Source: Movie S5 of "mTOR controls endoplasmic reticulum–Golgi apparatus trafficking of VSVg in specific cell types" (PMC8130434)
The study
The authors use the RUSH assay to follow a model secretory cargo, VSVg, in living cultured cells, and test whether mTOR inhibition or TSC1 deficiency affects its transport between the endoplasmic reticulum (ER) and Golgi apparatus.

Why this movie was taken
It appears to be the untreated control (no mTOR inhibitor INK128) for PC12 cells, a rat adrenal pheochromocytoma line. The caption listed for this file names shTSC1 fibroblasts, but the printed label "Untreated" and the 2-min, 1-h timing fit PC12, so the identification is not certain. Cells express VSVg-EGFP (grey levels) with a streptavidin hook that holds it in the ER; biotin, added at 0 min, frees it from the hook. Single panel; spinning-disc maximum projections of z-stacks, 30 frames, about 2 min apart, 0 to 58 min by the printed clock. No scale bar is visible in the frames shown.

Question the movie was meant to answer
How do the distribution and brightness of the VSVg-EGFP signal in an untreated cell change, if at all, during the hour after biotin, and when?

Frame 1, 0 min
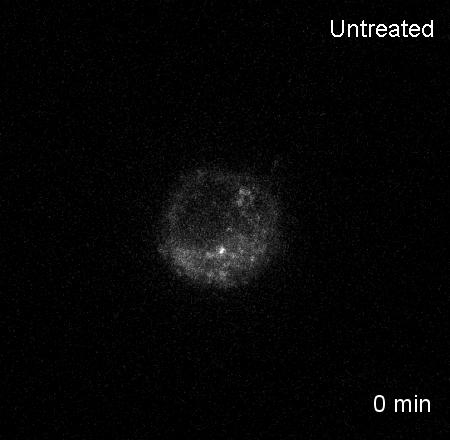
The cell, probably a PC12 chromaffin-tumour cell, is holding most of its VSVg-EGFP in the ER, where the streptavidin hook grips the cargo through its streptavidin-binding peptide. Biotin outcompetes that peptide and frees the cargo. In other cells, freed VSVg trimers gather at ER exit sites, leave in COPII-dependent carriers, pass through the ER-Golgi intermediate compartment to the Golgi beside the nucleus, and then travel to the plasma membrane. This untreated cell is one example of that route, against which mTOR inhibition can be compared.

At 0 min the cargo is still spread dimly through the cytoplasm, as expected for ER retention. A large, darker region is probably the nucleus, leaving a thin cytoplasmic rim on one side and a thicker, brighter mass on the other, where more ER is stacked in the projection. The retention does not look perfectly uniform: one compact bright spot lies at the nuclear edge of that mass, and a fainter clump sits on the opposite side of the cell. In COS-7 cells a hooked RUSH cargo already loads into COPII-marked exit sites before biotin arrives (PMC7390636), so preloaded exit sites are one candidate for these spots. Leaked cargo, aggregates or autofluorescent lysosomes remain possible, and without a marker I cannot choose. A spot that grows as the diffuse pool fades would favour Golgi delivery.

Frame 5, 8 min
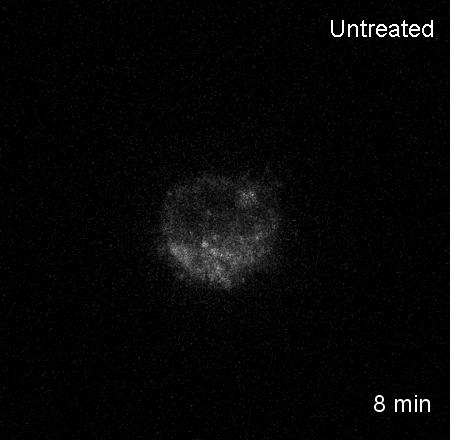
Most of the cargo still appears to be in the ER at 8 min: the VSVg-EGFP haze keeps its thick mass beside the nucleus and its thin rim, and no juxtanuclear cluster is growing. Some lag is expected, because biotin must enter the cell and strip cargo from the hook before VSVg can diffuse to exit sites and be packed into carriers. RUSH timing also differs between cells: in HeLa, VSVg peaked at the Golgi within 20 min in only 53% of cells, and strong expressers tended to leave the ER later (PMC11811055).

The compact spot at the nuclear edge fades rather than vanishing: it is still the brightest point of the mass at 2 and 4 min, at about three quarters and then two thirds of its starting brightness, and by 6 min it no longer stands out. Other small puncta then lie in changing places near the same edge. They could be exit sites, some perhaps loaded before release, or early carriers, but similar ones existed at 0 min and 2-min sampling cannot link them, so they do not prove export. The clump on the opposite side stays in place, suggesting a more stable compartment, still unidentified.

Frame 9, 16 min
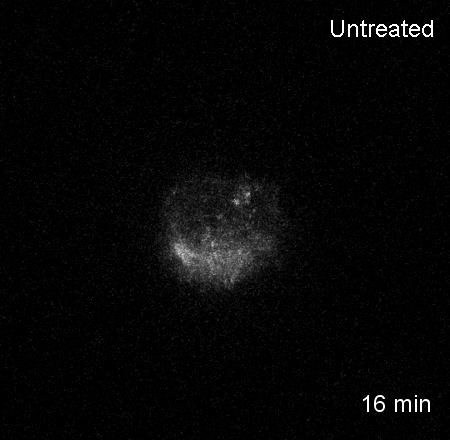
The cell still holds most of its VSVg-EGFP in the ER-like mass beside the nucleus at 16 min, but the cargo is becoming less even within it. One flank of the mass has brightened since 10 to 12 min and is now its brightest part, while the thin rim on the far side of the nucleus has been slowly dimming. Cargo freed from the hook can diffuse through the ER, so it could be collecting in that flank, or the ER itself could be shifting; the flank is still diffuse, unlike a compact Golgi.

The clump on the opposite side changes texture, looking streaky at 10 to 12 min and split into two or three compact spots at 14 and 16 min. It fluctuates without getting steadily brighter and was already structured in the first minutes, so it gives no evidence of receiving freed cargo; a lysosome or other stable compartment fits as well as a Golgi element.

Puncta within the mass stand out at 10 and 12 min, then become less distinct, as transient exit sites or carriers might. Without depletion of the main mass, bulk ER-to-Golgi transfer is not yet evident. A delay this long falls within the cell-to-cell spread reported for VSVg RUSH in HeLa (PMC11811055).

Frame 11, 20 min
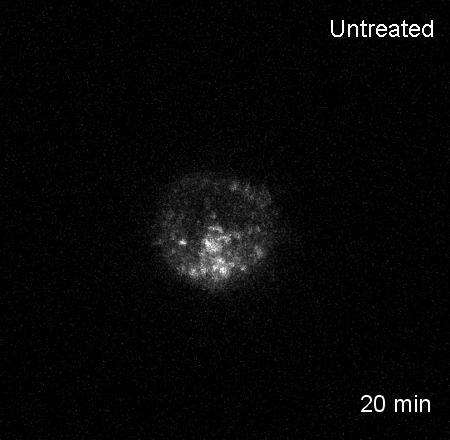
The freed cargo now appears to be leaving the bulk ER in a wave. At 18 min the smooth VSVg-EGFP haze breaks into many small puncta across the mass, and by 20 min these give way to brighter, coarser clusters, the largest at the nuclear edge and another nearer the cell margin, with smaller spots scattered around. The flank that was diffusely bright at 16 min has dimmed to little more than one compact spot, so the cargo is probably being concentrated from ER membrane into exit sites and ER-Golgi intermediate elements, some perhaps already gathering at the Golgi.

Dynein usually draws such carriers toward the centrosome, which would explain the juxtanuclear cluster, but 2-min sampling shows no tracks. The cell hardly turns or drifts in the plane over these frames, so in-plane rotation does not explain the new pattern, though a roll or focus shift could still sharpen it. Haze remains, so export is incomplete. The clump on the opposite side disperses over the same minutes, leaving a few dim spots toward the cell edge; it therefore does not become the cell's main cargo destination.

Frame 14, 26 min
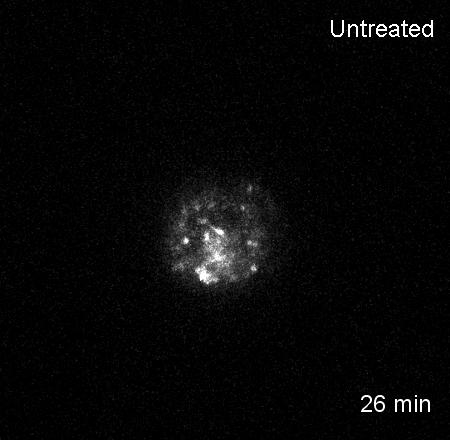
The cell is now gathering freed VSVg-EGFP into what is probably its Golgi. By 22 min the separate clusters have joined into one grainy mass between nucleus and cell margin. By 24 min that mass resolves into bright, elongated pieces, including a short bar at the nuclear edge that persists at 26 min. Carriers fusing with stacked cisternae would produce such ribbon-like shapes, whereas exit sites should stay small and scattered.

Delivery is unfinished: haze still fills the central region at 26 min, and compact spots stand out around the periphery. One flank spot has held roughly the same place since 20 min, which suits a long-lived exit site or intermediate compartment better than a travelling carrier. The newer spots could be inbound or post-Golgi.

The brightest patch now lies near the cell margin, probably enlarged from a smaller one at 24 min. It may be another Golgi element or an early post-Golgi pool. The cell's outline also shifts, so rotation may contribute.

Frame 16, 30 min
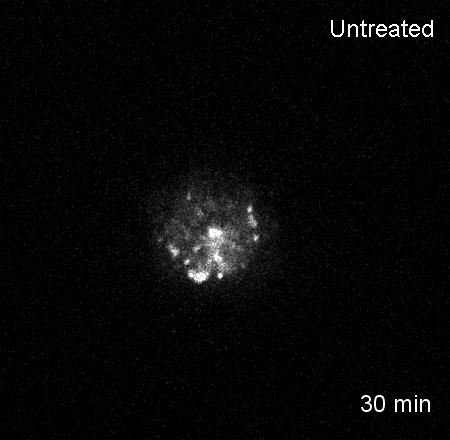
The cell continues to concentrate VSVg-EGFP into a few compact membranes, the strongest sign so far that Golgi delivery is under way. The juxtanuclear bar becomes part of a lobed cluster by 28 min, and by 30 min a short, bright clump remains there, as expected if arriving carriers fuse with Golgi cisternae. Haze still trails from it toward the margin, so some cargo probably remains in the ER or in unresolved carriers, but haze in the outer cytoplasm has thinned by about a third since 24 min.

The dark nuclear region, already shrinking at 26 min, can no longer be made out: haze and spots now lie over that part of the cell. The cell may have rolled, or loaded membranes may have spread above or below the nucleus, so I can no longer place the nuclear edge.

The marginal pool opens into a chain of spots at 28 min and is a compact, lobed patch again at 30 min. That suits clustered Golgi or intermediate elements better than a uniform patch of plasma membrane, though a turn of the cell could contribute. More bright spots line both flanks near the cell edge. They could be post-Golgi carriers, but peripheral exit sites or intermediate elements fit equally well, and no continuous surface rim has appeared. The flank spot I called long-lived persists to 28 min, but cannot be followed confidently to 30 min.

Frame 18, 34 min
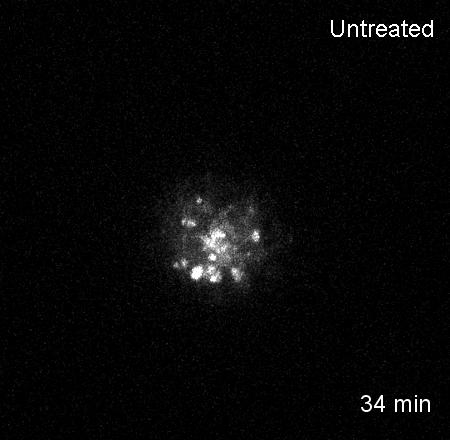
The cell now carries its VSVg-EGFP in one large central cluster plus a growing set of marginal compartments. At 32 min the central clump broadens into a bar with a second group of clusters between it and the cell margin. By 34 min that group is no longer in the same place, and two new bright clumps lie along the margin in a row with the older marginal patch, all to the same side of it. The second group may have moved outward or fused into them, but 2-min sampling and possible cell rotation prevent me from linking them.

Along one flank, a row of spots reduces to one main compact spot. That spot was already present at 32 min and stays in nearly the same place without brightening much, so its neighbours probably dimmed, moved or left focus rather than merging into it. The outer haze remains thinner than before 26 min, consistent with continued ER depletion, though haze persists around the central cluster.

The marginal patch matches the central cluster in peak brightness, but the central cluster contains about three times as much bright signal, so it remains the best single candidate for the main Golgi. The marginal clumps could be dispersed Golgi elements, large intermediate compartments or post-Golgi endosomes. A continuous surface rim is still absent, so bulk plasma-membrane delivery is not evident.

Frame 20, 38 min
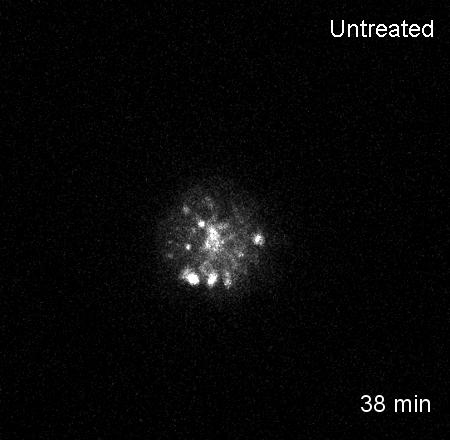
The cell seems to have settled into a two-part arrangement, with VSVg-EGFP held in a central cluster and in a few bright compartments near one margin. At 36 min the central cluster sends out short arms, and a bridge joins two marginal clumps; by 38 min most arms and the bridge are gone, leaving a softer central patch and three separate clumps. Such brief links suit tubules or carriers on microtubules radiating from a centrosome-associated Golgi, though ER strands or cell rotation could look similar.

The persistence of the central cluster in nearly the same place since 28 min makes a Golgi more plausible there. The marginal clumps rival it in peak brightness but each holds much less signal. The flank spot opposite the smaller puncta also persists and brightens by about a quarter since 34 min, as a compartment still receiving or merging cargo would; two small spots on the other flank last from 36 to 38 min.

Dim haze still fills the rounded cell at 38 min, so export is incomplete, but in the outer cytoplasm it is only about three quarters as bright as in the first minutes. Partial ER depletion there is the likeliest reading. No continuous surface rim is visible.

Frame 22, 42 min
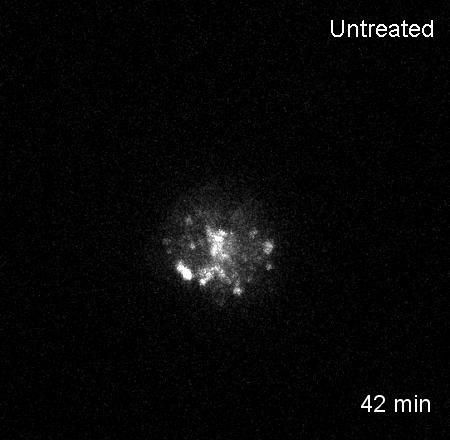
The cell restores brightness to its central membranes without clearly adding cargo to them. The central VSVg-EGFP cluster, soft at 38 min, is brighter and lobed at 40 min, then an elongated, forked ribbon at 42 min, but its bright area only returns to about what it was at 34 to 36 min. At 40 min a short row of spots leads into it; by 42 min the row is gone and a pointed arm lies on that side. Carriers fusing with Golgi cisternae would explain the row's loss, although 2-min sampling cannot show them merging. The ribbon shape and the lasting central position still favour Golgi.

The marginal compartments diverge, so "settled" was premature at 38 min. One stays very bright and lengthens, while the middle one broadens, then loosens into an arch reaching toward the central ribbon. That near-connection suits Golgi elements linking up or exchanging cargo by tubules, though the cell also turns by a few degrees and could realign them. The flank spot persists, dimming by nearly half at 40 min and only partly recovering at 42 min. Faint haze remains and no surface rim has formed, so bulk plasma-membrane delivery is still not evident.

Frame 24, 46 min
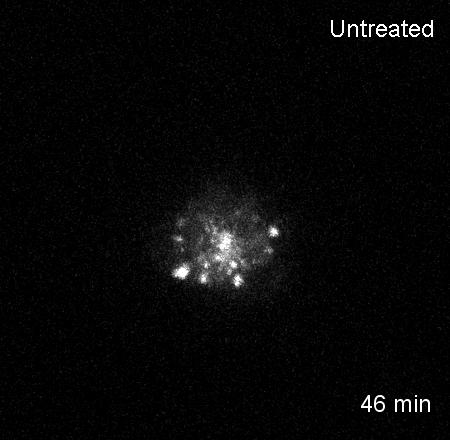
The cell breaks one of its apparent membrane links while keeping VSVg-EGFP in the same main compartments. The arch near the margin resolves into separate spots by 44 min, and by 46 min discrete spots lie between the central cluster and the margin. My suggestion of Golgi elements linking up therefore needs softening: the arch was either a brief connection or a row of unresolved neighbours. Its break-up could reflect tubule fission or elements separating along microtubules, with the direction of cargo flow unknown.

The central ribbon loses its fork and becomes a rounder cluster surrounded by haze, still consistent with Golgi seen at another angle. The brightest marginal compartment extends a short projection outward at 44 min, then is compact again at 46 min. The persistent flank spot becomes brighter and tighter, but only regains the signal it had at 38 min, so its dip and recovery look more like a change of focus or shape than steady accumulation. The marginal spot on that side also brightens by 46 min, perhaps as close neighbours coalesce. No surface rim appears, leaving bulk plasma-membrane delivery unsupported.

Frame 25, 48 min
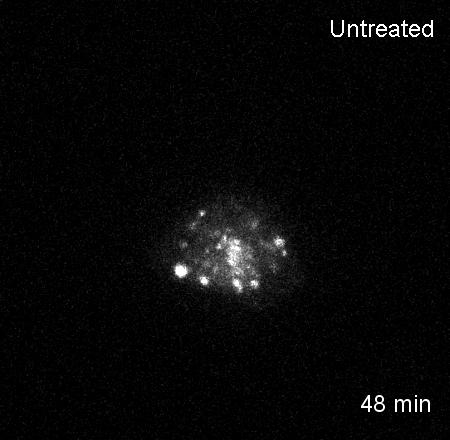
The cell body shifts and turns between 46 and 48 min, carrying its VSVg-EGFP compartments with it. A turn of about 8 degrees with a displacement of roughly one-twentieth of the cell's width brings most of the 46-min spots onto 48-min ones, while the brightest marginal compartment hardly moves, as though the cell swung about that side. Much of the rearrangement is therefore motion of the whole cell rather than vesicle traffic.

Beyond that movement, the central Golgi candidate looks looser: it stretches from a compact mass into a grainy column with small spots beside it, as cisternae separating, tubules budding or a tilted ribbon might look. The bright spots that lay between it and the margin at 46 min are now displaced, dimmer or lined up with the marginal row, and a fourth compact spot sits at the margin. Outward movement of a carrier could explain the fourth spot, but so could the turn bringing it into view.

The brightest marginal compartment rounds up, suiting a vesicular endosome or lysosome somewhat better than a Golgi ribbon, though a compact mini-stack remains possible. The persistent flank spot is slightly looser and dimmer beside a small neighbour; it may have shed a carrier or shifted in focus. Haze persists without a surface rim, so neither complete ER export nor bulk surface delivery is evident.

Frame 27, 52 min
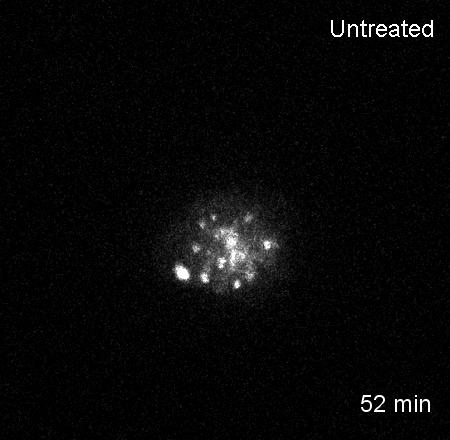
The cell is remodelling its central Golgi candidate while spots on opposite flanks draw inward. The grainy column of VSVg-EGFP gains brighter knots by 50 min, and by 52 min it forms a compact clump joined by haze to a branching lower cluster, as a Golgi ribbon partly separating into stacks might. A compact spot appears beside the column at 50 min and is a larger, two-lobed body by 52 min, perhaps two carriers or mini-stacks meeting.

The persistent flank spot and small spots on the other flank lie closer to the centre than at 48 min. Dynein-driven transport could do this, but so could a change in cell shape; simple in-plane drift would not.

The brightest marginal compartment stays put but becomes larger and oval, so my vesicular reading from its roundness is weaker; fusion with a neighbour is possible. The fourth marginal spot persists at 50 min, then is diffuse and farther inward, giving no support to outward delivery. Haze remains without a surface rim.

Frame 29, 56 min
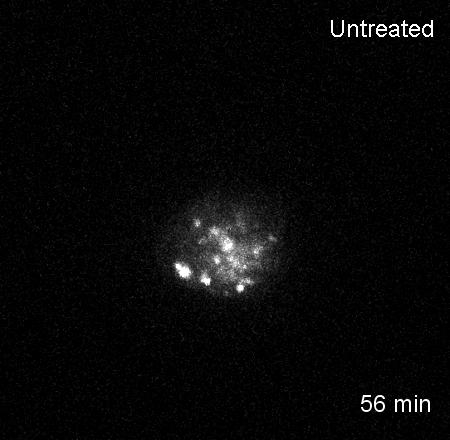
The cell is splitting and regrouping its peripheral VSVg-EGFP compartments while the central Golgi candidate stays in place. The persistent flank spot stretches outward into a short chain by 54 min and is two separate, dimmer pieces by 56 min, as a tubule drawn along a microtubule and then cut might look. This outward spread weakens my suggestion of steady dynein-driven movement toward the centre.

The brightest marginal compartment grows a pointed projection at 54 min and has a second lobe at 56 min, so a small element may be budding from it or docking onto it. The diffuse fourth marginal spot becomes compact beside its neighbour at 54 min, then loosens again.

The two-lobed body near the centre tightens into one spot at 54 min, which suits merging, but dims by 56 min. The upper central clump persists with a knotted arm, while the lower cluster turns hazy, perhaps through tilt or dispersal. There is still no surface rim, so bulk plasma-membrane delivery remains unsupported.

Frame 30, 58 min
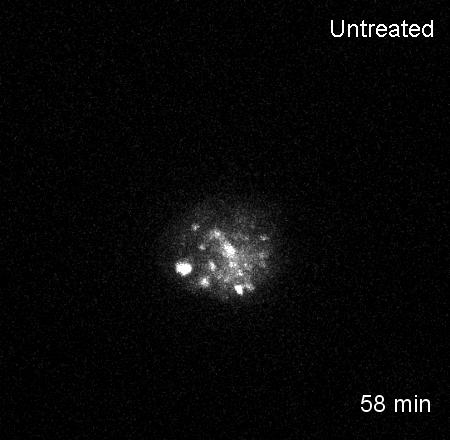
The cell ends the hour with VSVg-EGFP still concentrated in its central Golgi candidate and a few marginal compartments. The brightest of these loses its second lobe and becomes one rounded body by 58 min, but its total signal hardly changes, so a two-lobed compartment rounding up or turning fits as well as docking and fusion. The middle marginal compartment dims while the third, farther along the margin, brightens and broadens, perhaps through a small turn of the cell or a change of focus. The central clump keeps its arm as a slanted ribbon, while the hazy lower cluster resolves into small spots, as mini-stacks or carriers might. Of the divided flank spot, the outer piece remains but the inner one fades to haze.

Across the movie, this untreated cell keeps its cargo mostly ER-like until about 16 min, breaks it into puncta at 18 to 20 min, and gathers it into compact membranes by about 30 min, which it then remodels. This fits ER export and probable Golgi delivery. From about 30 min the compartments neither gain much nor lose much signal overall, so there is no sign of the cargo leaving them in bulk. Residual haze and the absent surface rim likewise leave complete export and bulk plasma-membrane arrival unsupported.

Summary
The RUSH hook holds VSVg-EGFP in the ER until biotin frees it. In other cells, freed VSVg leaves through COPII exit sites, crosses the intermediate compartment to the Golgi, then travels to the plasma membrane. This cell, probably PC12, begins with a dim cargo haze that thickens beside a dark region, probably the nucleus, plus a few spots. The distribution stays mostly ER-like until about 16 min. At 18 to 20 min the haze breaks into puncta and coarser clusters, as expected if cargo enters exit sites and intermediate elements. From 22 to 30 min these gather into compact, partly elongated membranes, probably including Golgi, while haze in the outer cytoplasm thins by about a third. A central cluster then persists to the end, holding roughly 40% of the concentrated signal, with several smaller bright compartments along one margin. Both keep remodelling, and some of the change is the whole cell turning, most clearly between 46 and 48 min. Haze remains and no continuous surface rim appears, so neither complete ER export nor bulk plasma-membrane delivery is evident.

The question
The movie answers this partly. VSVg-EGFP clearly changes from diffuse to concentrated: compare 0 min with 20, 38 and 58 min. The share of signal in bright structures rises from about 15% at the start to about a third at 20 min and half by 32 min, then stays near that level. Total displayed signal dips slightly by 8 min, is about 30% above its starting value by 30 min, and then stays nearly level while the background stays low. A maximum projection gains brightness when stacked haze condenses into spots, and the brightest spots are clipped, so this need not mean more cargo. ER export and Golgi delivery are the likeliest reading, but no organelle marker proves it. One cell cannot set the normal rate, show an mTOR effect or settle the uncertain cell identification.

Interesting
First, the cargo seems to stop at the concentrated stage. In another untreated movie of this set, with spindle-shaped cells, cargo clusters beside the nucleus by 6 to 7 min, peaks near 18 min and has largely faded from there by 39 min; an INK128-treated cell in the set shows a lit cell surface by 39 min. Here the compartments keep their signal from about 30 to 58 min. Late release, slow Golgi exit in this cell type, or a rounded, unhealthy cell could explain this. I am confident of the plateau but not of its cause. A longer recording, a surface antibody against VSVg and a viability dye would test it.

Second, cargo stays mostly ER-like for about 16 min, then clusters within a few minutes. In HeLa, VSVg peaked at the Golgi within 20 min in only 53% of cells, and high expressers tended to lag (PMC11811055), so the delay may reflect expression level rather than cell type. Slow biotin entry, trimer folding or exit-site loading are alternatives. I am moderately sure of the delay in this cell. Many cells graded by expression, varied biotin doses and a SEC31 marker would test it.

Third, one marginal compartment matches or exceeds the central Golgi candidate in peak brightness (38, 48 and 58 min), though it contains only about a third as much bright signal. Such compartments could be dispersed Golgi stacks, intermediate elements, endosomes or lysosomes. Their identity is harder to judge because the dark nuclear region shrinks by 26 min and is gone by about 28 to 30 min, so the cell may have rolled. Co-imaging GM130, ERGIC-53, TGN46, Rab11 and LAMP1 with a nuclear dye, and the original z-stacks, would separate these.

